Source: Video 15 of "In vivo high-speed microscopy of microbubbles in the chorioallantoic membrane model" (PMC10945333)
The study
The authors inject Definity lipid-shelled microbubbles into a vein of the chorioallantoic membrane (CAM) of living duck embryos grown outside the shell (days 11-13), apply focused ultrasound, and film the bubbles and vessels at high speed while recording acoustic emissions.

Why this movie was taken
It shows the superficial capillary bed, deliberately brought into focus, on the vascular network scale. Ultrasound is a single 5 ms pulse at 1.04 MHz, 3 MPa peak negative pressure. Transmitted brightfield, no fluorescent marker; one panel. 10x objective, 3,000 frames/s (about 0.33 ms apart), 1 µs shutter; stated field of view 2.65 x 2.65 mm, no scale bar. The printed clock runs from -28.52 to +50.02 ms; zero is presumably pulse onset, though this is not stated. Numbered red lines with green ends (1-12) are overlaid annotations, probably vessel diameter measurements; the paper does not explain them.

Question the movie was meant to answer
What, if anything, happens to the microbubbles, the vessels and the blood in this bed during and after the pulse, where, and for how long?

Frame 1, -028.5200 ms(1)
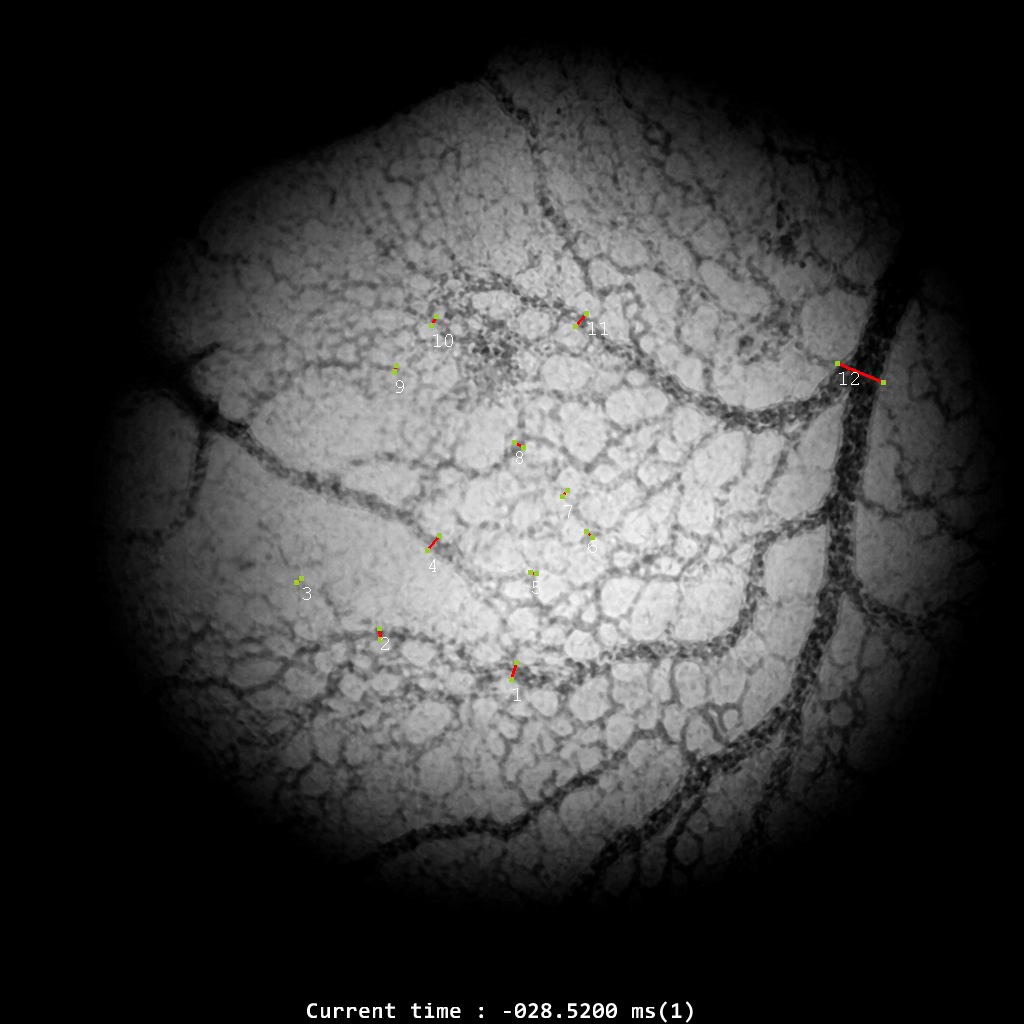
This is the chorioallantoic membrane, the duck embryo's gas-exchange organ. Embryonic arteries feed a dense, flat capillary plexus near the outer surface, and veins collect the reoxygenated blood. Haemoglobin in the nucleated red cells absorbs the light, so the vessels outline themselves. A trunk at marker 12, roughly 0.14 mm wide if the stated field spans the frame, gives off branches that break into a mesh of fine channels around paler avascular islands. A still frame cannot tell artery from vein.

Definity bubbles, typically 1–3 µm across, should be circulating with the red cells, but none can be identified at this scale. The pulse will test what they do to this bed: at 3 MPa near 1 MHz, bubbles are expected to expand and collapse violently, which could displace blood, distend or invaginate thin walls, or rupture them.

At −28.5 ms, presumably before the pulse, the network looks continuous and filled, with grainy red-cell columns in the larger branches and no visible gas pockets. Granular dark patches between markers 10 and 11, and smaller ones toward the trunk, are probably crowded red cells, either in locally dense vessels or already leaked into tissue. They matter as a baseline: they cannot later be attributed to this pulse.

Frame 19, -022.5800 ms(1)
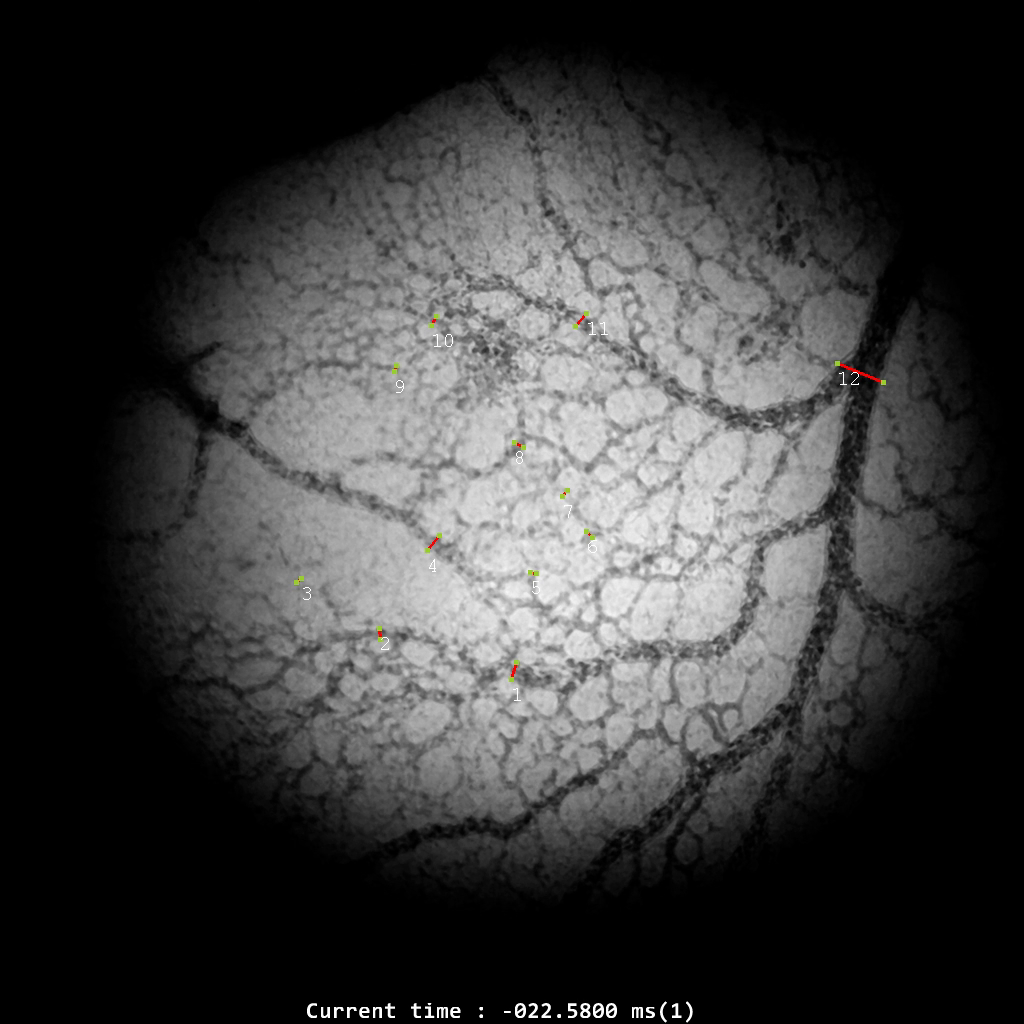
The bed is perfused and steady, and its flow now tells veins from arteries. Red cells in the trunk at marker 12 move up the tree at about 4 mm/s, fed by branches that converge on it, including the vessels from markers 1 and 11, where cells travel toward the trunk at a little over 2 mm/s. That is a draining vein with its venules. In the opposite tree, cells creep outward along the vessel ending at marker 4 at about 1.5 mm/s, so this is a terminal arteriole supplying the plexus. Over these 6 ms a trunk cell advances only about 20 µm, so the picture looks nearly still although nothing is stagnant.

No vessel visibly widens, narrows or empties. The dark patches between markers 10 and 11 hold their fine texture while neighbouring vessels move, so those cells are probably not flowing. No gas pockets appear. At roughly four heartbeats per second, a few milliseconds is only a few percent of a cycle, so a large change within milliseconds of the pulse would be too fast for the heart or for wall muscle.

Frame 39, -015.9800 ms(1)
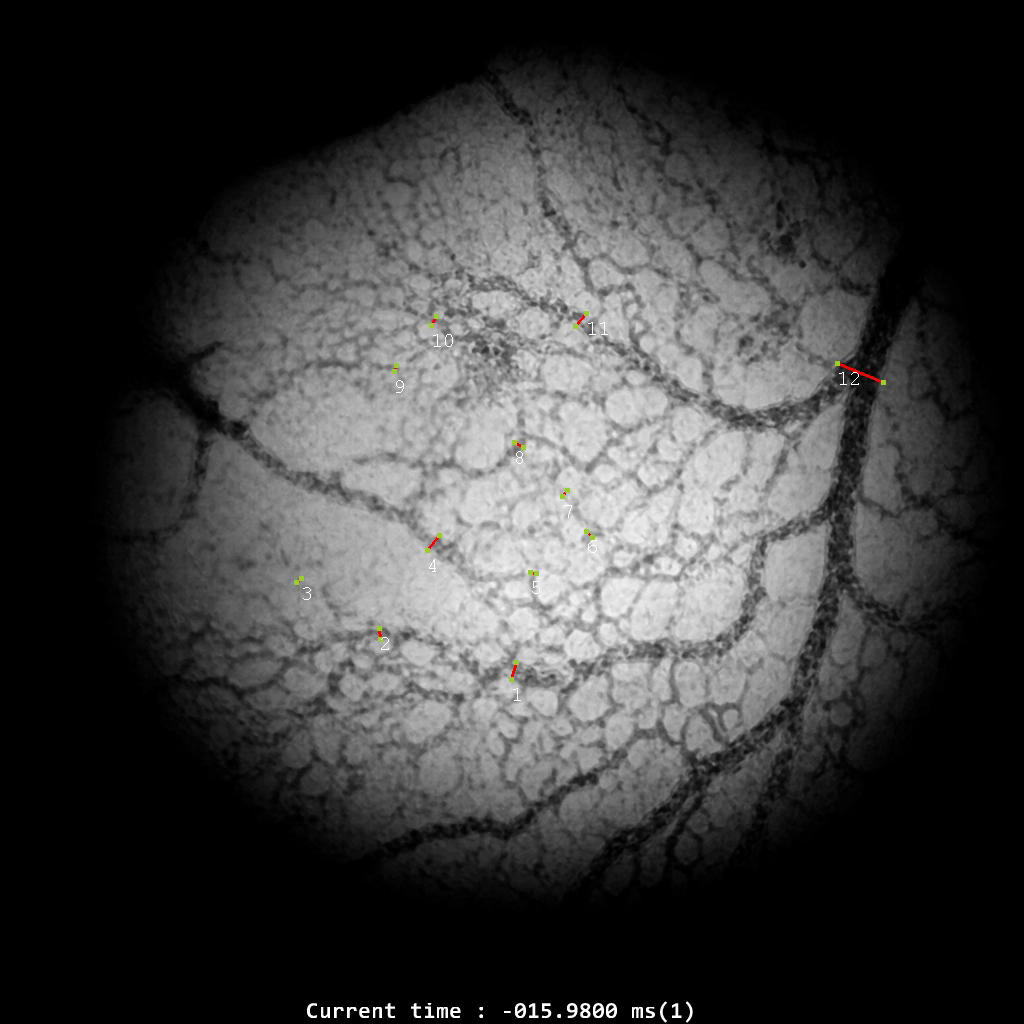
The capillary bed remains undisturbed and perfused. Over another 6.6 ms, red cells continue up the trunk at about 4 mm/s, drain through the marker 1 and marker 11 venules at a little over 2 mm/s, and enter the plexus through the marker 4 arteriole at about 1.5 mm/s. Vessels hold their calibre at the numbered sites, the avascular islands keep their outlines, and no gas pocket or newly emptied segment appears. The dark patches between markers 10 and 11 neither spread, clear nor join the flow, so they are probably cells trapped in stagnant channels or already lying in the tissue.

The quiet record now spans about 12.5 ms, more than twice the planned 5 ms pulse. Heartbeat and tissue drift therefore cause no visible wall displacement over a pulse-length window here, and flow keeps one direction in each vessel, which makes this a fair control for what follows. It says nothing about the bubbles: micrometre-sized bubbles could be circulating throughout this bed without being resolved.

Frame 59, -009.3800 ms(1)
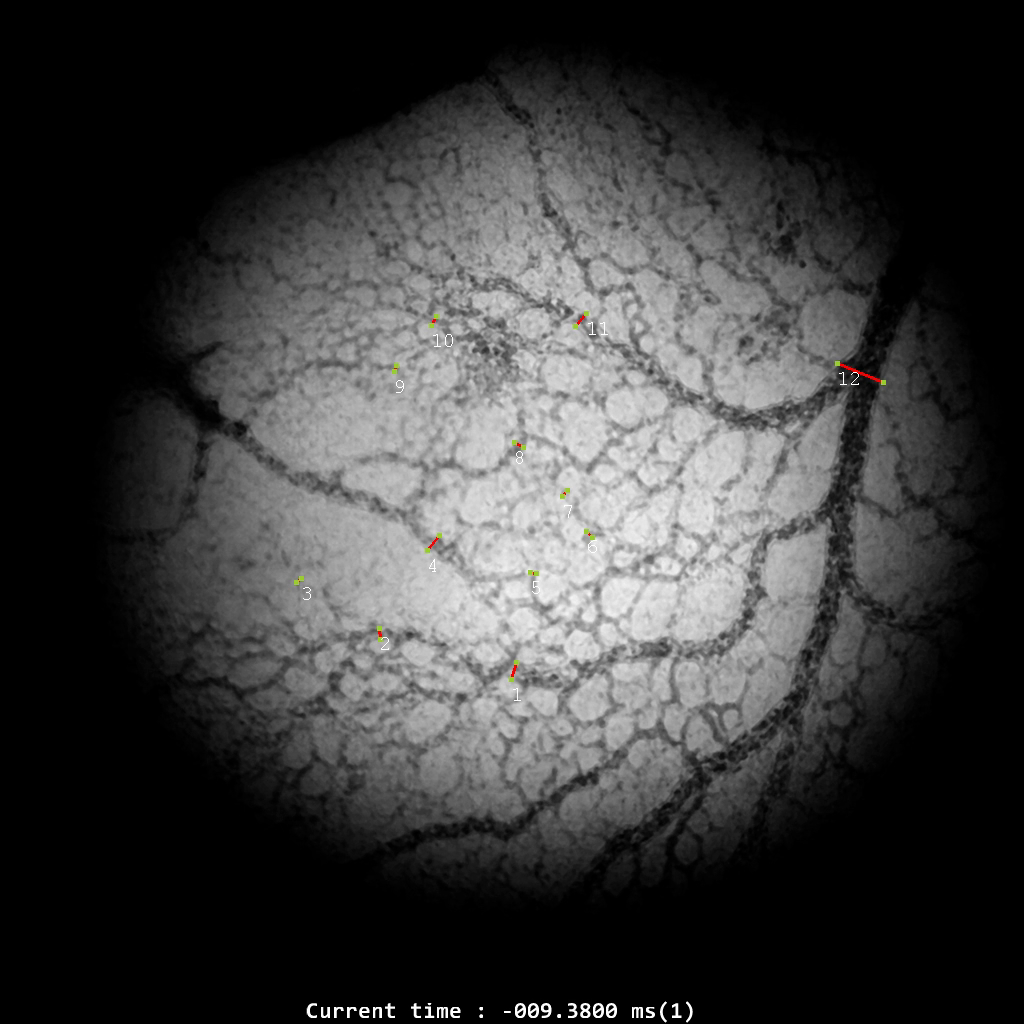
The capillary bed is still at rest in its structure while blood flows through it. Vessels at the numbered sites keep their calibre, the mesh stays filled around its avascular islands, and the crowded red cells between markers 10 and 11 stay fixed. In the venous tree, cells still run toward the trunk and then up it; in the marker 4 arteriole they still run out toward the plexus. Speeds look about a tenth lower than at the start, close to 2 mm/s in the venules and 3.5 mm/s in the trunk. A gentle decline like that is probably the falling phase of a heartbeat, although too little of a cycle is recorded to be sure.

No gas pocket appears, which fits bubbles that are still intact and too small to resolve, but would look the same if few were present. The quiet record now spans about 19 ms, nearly four pulse lengths but still under a tenth of a heartbeat at the roughly 4 Hz assumed earlier. It rules out visible spontaneous motion of the walls on the pulse's timescale, but not slower swelling or drift with the heartbeat.

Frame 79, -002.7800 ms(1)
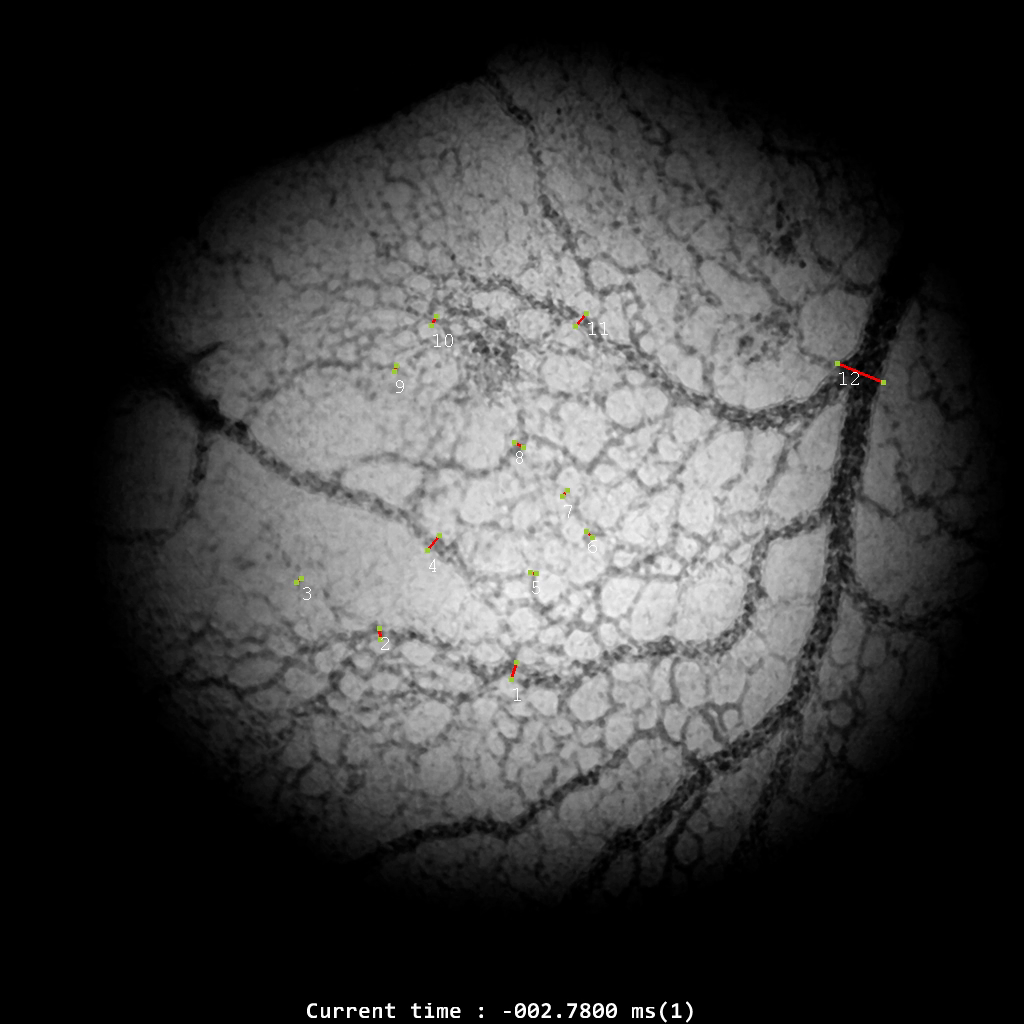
The capillary bed is still unperturbed just under 3 ms before the presumed pulse onset. Over this 6.6 ms no vessel visibly changes calibre, the mesh stays filled around its avascular islands, the crowded red cells between markers 10 and 11 stay put, and no gas pocket appears. Red cells keep draining from the marker 1 and marker 11 venules into the trunk at about 2 mm/s, and the marker 4 arteriole keeps delivering them to the plexus at about 1.5 mm/s, continuing beyond the marker into finer branches. The broad pale island between markers 2 and 4 carries no visible red-cell columns at rest, so its paleness is normal for this tissue.

The control record now covers nearly 26 ms, about five pulse lengths. If zero marks onset, this is close to the last view of the resting bed: any bubbles are still below resolution, and the walls carry only the load of blood pressure and flow. The dark patches, including those between the marker 11 vessel and the trunk, are the places to compare most carefully afterwards, since new leakage there would be easy to confuse with what was already present.

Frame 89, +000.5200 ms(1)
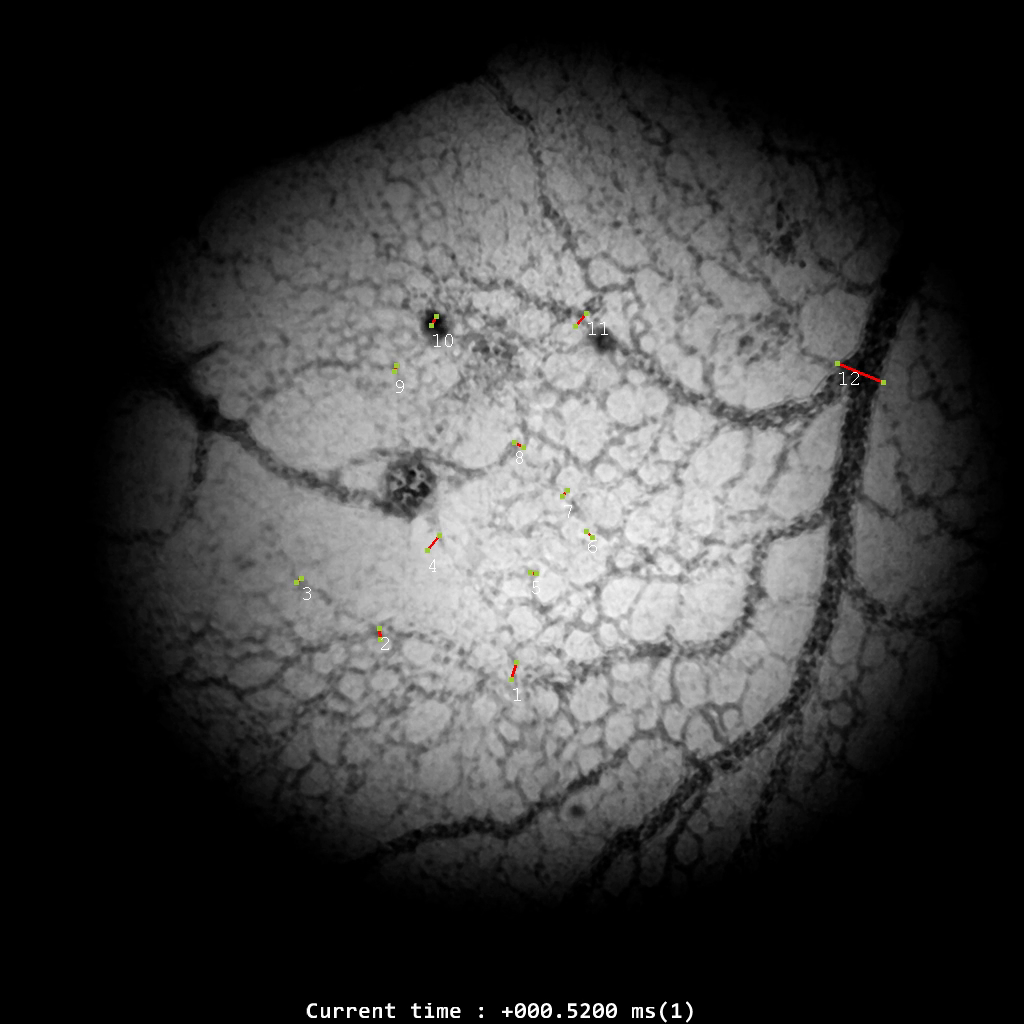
The ultrasound is now acting on gas in the bed. Between −1.13 and −0.80 ms dark clouds appear together beside markers 1, 2, 4, 6 and 8 and near 9 and 10, so the clock's zero does not mark acoustic onset as first presumed. Each is about 60–115 µm across; the one at marker 4 is composite and swells to 0.16 mm. They are probably driven bubbles that expand and gather into clouds.

The clouds then fan outward from the middle of the bed at about 0.1–0.4 m/s, far faster than blood. The marker 1 cloud crosses the mesh and a lower branch, shrinking to 40 µm; the marker 8 cloud heads for marker 11; the marker 4 cloud drifts about 150 µm obliquely off its arteriole. Paths that ignore vessel walls suggest bubbles leaving the lumen, as radiation force can do in brain slices [PMC11798480].

Blood is jolted and then runs backward: by −0.14 ms cells in the marker 1 venule move away from the trunk, toward the injured bed. The arteriole's branch beyond marker 4 has lost its red cells. The trunk keeps its calibre, and no leak is evident yet.

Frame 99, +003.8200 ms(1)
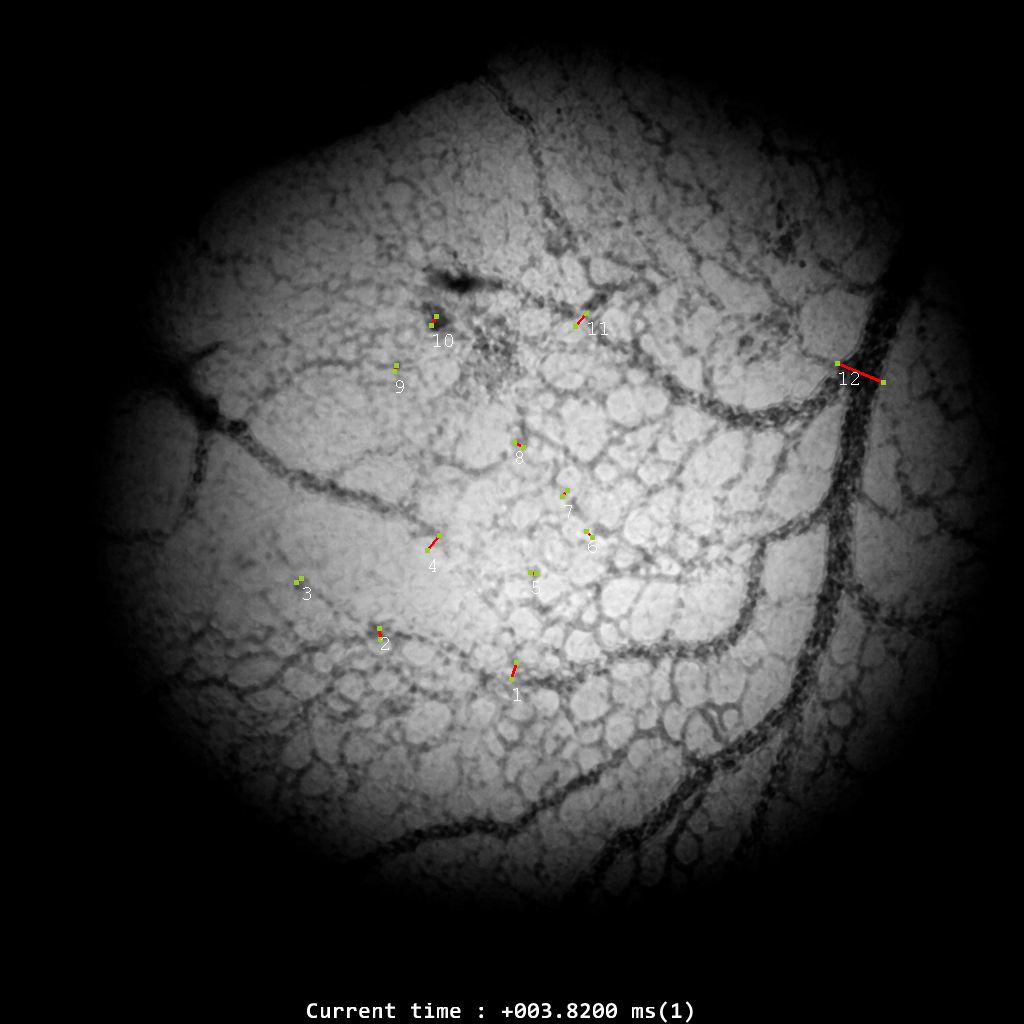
The gas leaves the central bed while blood pours back toward it. The marker 4 cloud shrinks from 0.16 to 0.09 mm by +1.18 ms as it crosses the avascular island beyond the arteriole at about 0.4 m/s, and only a speck of about 35 µm remains at +1.51 ms. Because it follows no visible vessel, it has probably escaped the lumen. The cloud that came from marker 8 enters the side branch beside marker 11 and spreads along it. Gas from marker 10 moves a short way on, then stretches to about 200 µm along a neighbouring vessel, leaving a dark spot about 75 µm wide at marker 10.

Flow has changed direction in the veins. Cells run away from the trunk at about 15 mm/s in the marker 1 venule and 13 mm/s in the marker 11 venule; between their junctions the trunk slows almost to a halt, and beyond marker 12 it runs backward. The marker 4 arteriole, briefly pushed back, refills to the marker at about 20 mm/s, over ten times its resting speed. Low-resistance openings in the central bed would draw blood in from both sides like this. The trunk holds its calibre.

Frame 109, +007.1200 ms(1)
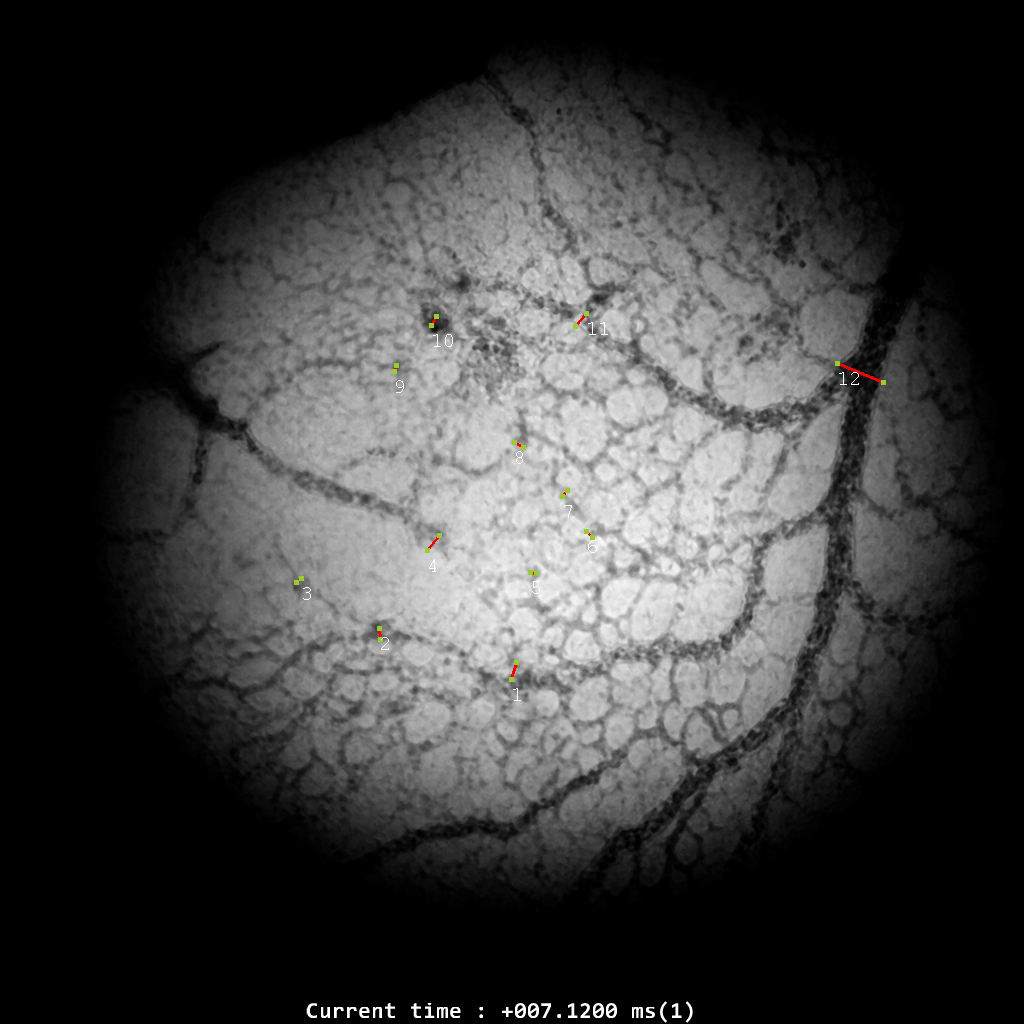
The sound has probably stopped, but the abnormal flow continues without it. The stretched cloud above marker 10 collapses between +3.82 and +4.15 ms from about 200 µm to a spot of roughly 60 µm, then only fades slightly. That abrupt loss comes about 5 ms after the first clouds appeared, so the gas was probably no longer driven and shrank back to small residual bubbles.

Blood now converges on the injured sites by itself. The marker 1 and marker 11 venules still run backward at about 14 and 12 mm/s, and the marker 4 arteriole runs forward at about 20 mm/s, so pressure in the surrounding tree is probably emptying into openings in the bed. A dark patch begins to form at marker 1, and a faint fringe appears past marker 4; these are probably cells starting to leak.

The spot at marker 10 keeps its 75 µm outline, and the side branch beside marker 11 keeps a dark mass; either could hold gas as well as cells. The branch beyond marker 4 stays empty, so the arteriole's inflow is not reaching its former route. The trunk keeps its calibre.

